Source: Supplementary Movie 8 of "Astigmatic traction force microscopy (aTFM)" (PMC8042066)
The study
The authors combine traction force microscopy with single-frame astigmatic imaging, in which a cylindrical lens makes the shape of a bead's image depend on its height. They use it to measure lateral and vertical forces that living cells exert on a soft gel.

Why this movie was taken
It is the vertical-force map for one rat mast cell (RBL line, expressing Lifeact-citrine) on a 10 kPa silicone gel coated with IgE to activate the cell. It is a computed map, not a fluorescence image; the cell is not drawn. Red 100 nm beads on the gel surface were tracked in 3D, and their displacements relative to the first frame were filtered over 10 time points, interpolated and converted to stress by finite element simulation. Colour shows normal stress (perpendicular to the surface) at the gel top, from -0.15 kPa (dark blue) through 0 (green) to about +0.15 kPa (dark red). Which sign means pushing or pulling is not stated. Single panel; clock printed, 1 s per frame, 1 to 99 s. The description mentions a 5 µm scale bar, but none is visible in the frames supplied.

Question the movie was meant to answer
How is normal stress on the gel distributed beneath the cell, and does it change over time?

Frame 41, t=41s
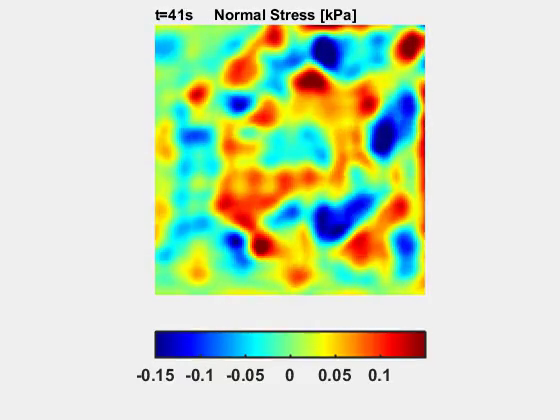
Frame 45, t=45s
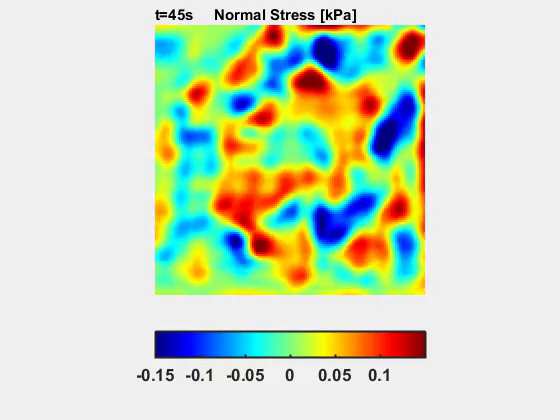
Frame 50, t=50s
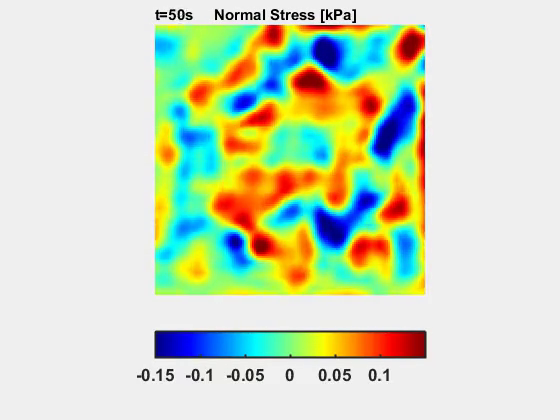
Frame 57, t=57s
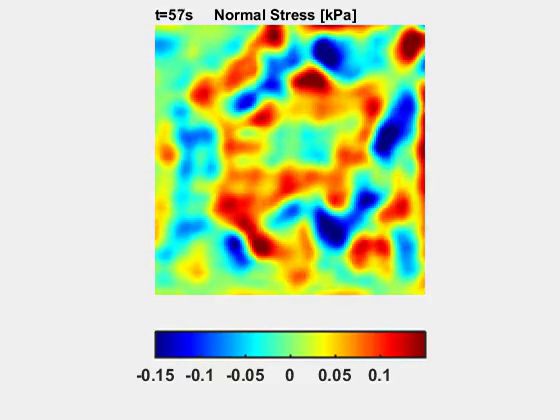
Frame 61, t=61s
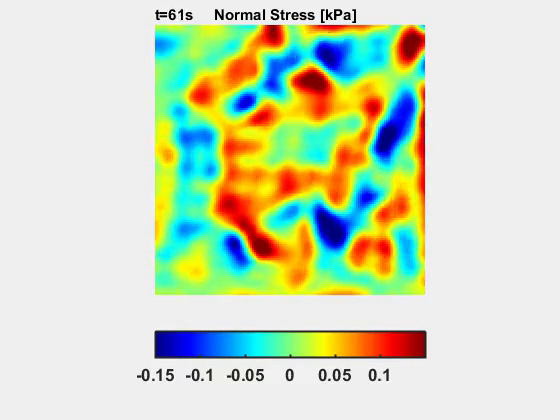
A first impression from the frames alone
A persistent positive focus changes its negative partner, so the axis of the pair turns by roughly a right angle. Seen: from about 27 s to the 70s the strong positive focus faces a strong negative focus on its outward side. The strip beside it, open from about 41 s, condenses into a compact spot that becomes strongly negative by 82-90 s, while the outward negative fades clearly after 82 s. By 90-99 s the main opposed axis runs along the margin instead of across it, and the positive focus has hardly moved. The notes record each part but not the change of axis. Inference: the cell may keep one anchor and redirect the pull or the cortical counter-load around it. If so, pair orientation reports changing force direction at a stable attachment.

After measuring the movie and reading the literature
One stress spot's strongest opposite neighbour changes
In a computed map of up-and-down stress under one mast cell, one of two opposite-sign neighbours of a steady spot fades at about 82-88 s while the other stays, so the pair only seems to turn; whether this is cell force or a limit of the measurement could not be decided.

First, what is missing. The deciding tests (raw bead heights, varied regularisation, a larger field) cannot be run on rendered movies, and I could not settle how this stress map is oriented relative to the actin image. There is one pair, in one cell.

The cell is a mast cell spreading on an IgE-coated gel. The first reader saw a steady positive focus whose negative partner lies outward at first and beside it at the end, and suggested an anchor whose load is redirected. The end states are real in the map: the axis goes from 72° at 41 s to 152° at 99 s while the focus drifts about 1 µm, and Fig. 3h prints both states. But nothing is seen to rotate. The lateral negative was -0.10 kPa by 48 s and about -0.12 at 55 and 99 s; the outward one fell from -0.134 to -0.078 between 82 and 88 s. One of two fixed patches faded.

Is that cell force? Fig. 1d argues for caution: background noise alone gives patchy normal stress with SD 53 Pa, and this map's RMS is 45-61 Pa. The outward patch is about 4 µm from the border, and 10 of 18 persistent foci change partner direction by over 60°. Against that, only 1 of 15 foci does so in the HeLa map from the same pipeline, the patterns persist for tens of seconds, and my noise simulation does not reproduce their build-up. I therefore do not call it an artefact.

Shear gives a split answer. Where it is strong enough to read, at the outward patch in one orientation and the focus in the other, it stays inward through the switch. If the map shares the actin image's orientation, though, shear near the lateral patch rises from 0.026 to 0.082 kPa between 68 and 99 s, with small outward arrows, beside a new ring of actin patches. In the other orientation shear there does not turn. Since the lateral patch was strong 25 s earlier and hardly changes, this does not explain the switch, but it is a possible local event.

Decoded heights suggest the gel at the outward site rises as that patch fades, but the same decode shows no pit at the lateral patch, so it is weak evidence.

Verdict: partner exchange in this one pair is seen; its cause is untested, split between measurement limits (about 50%) and real gel change (about 35%). Redirected load around an anchor is not supported (about 5%).

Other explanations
B. Real local gel change as the outer gel rises late in contraction (about 35%). For: roughly decoded Movie 6 height at N1 rises 10 to 41 nm over 74-88 s while P rises 48 to 56; the paper reports late vertical rise; HeLa foci are stable. Against: the height decode is poor. It puts N2 above P (69 against 60 nm at 99 s), which contradicts a pit there, and gives near-zero heights before 48 s; N1 began rising before its stress fell.
C. Local actin and force event at N2 (about 10%). For: if Movie 8 is oriented as Movie 5, a ring of bright actin patches forms near N2 at 74-99 s, and shear near N2 goes from 0.026 kPa at 68 s to 0.058 at 82 and 0.082 at 99, with small arrows turning outward. Against: N2 was strong 25 s earlier and barely changes; with Movie 7's orientation, shear near N2 keeps one direction (-91° to -101°). Registration is unresolved.
D. First reader: one anchor, redirected pull or counter-load (about 5%). Against: no travelling lobe and N2 does not strengthen as N1 fades. At N1 in the Movie 5 orientation and at P in the Movie 7 orientation, shear stays inward with no right-angle turn. Not excluded: in the Movie 5 orientation shear at P is only 0.02-0.04 kPa and its direction is unreadable, and case C's outward arrows would be a local shear change.

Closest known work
Nearest opened: PMC8042066 (source): same map, both end states in Fig. 3h; what is left is the timing and that one partner fades while the other stays. PMC9189428 (passages opened): monocytes on gels, 2.5D traction; stable centripetal traction ring, broad indentation, and short-lived central traction peaks that may merge several unresolved centres. Same: stable edge pull with changing local foci and a resolution caveat. Differs: podosome-bearing monocytes; no partner exchange in the passages read. PMC6405992 (passages opened): actin disassembly, reassembly and patterns in activating RBL cells; no normal-stress pairs in the passages read. Search summaries only, not opened: PMC3762859 (3D Fourier traction method), PMC5292691 (simulated accuracy limits and marker distribution).

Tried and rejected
Gradual rotation or a travelling lobe: not seen. Duplicate frames: none. Registration of Movie 8 to the cell by height, mask and rim correlation in eight orientations: no decisive winner; only Movie 7 as transpose of Movie 5 is clear. Height decode of Movie 6: rough, high-pass correlation 0.39-0.48 with heights computed from the stress map, and wrong-signed at N2. Noise simulation: inconclusive. Earlier 'map-wide step': narrowed after mapping, since the change is uneven. Earlier label 'artefact': withdrawn because the HeLa control showed stable partners. Focus counts are inflated because neighbouring foci can share one negative patch.

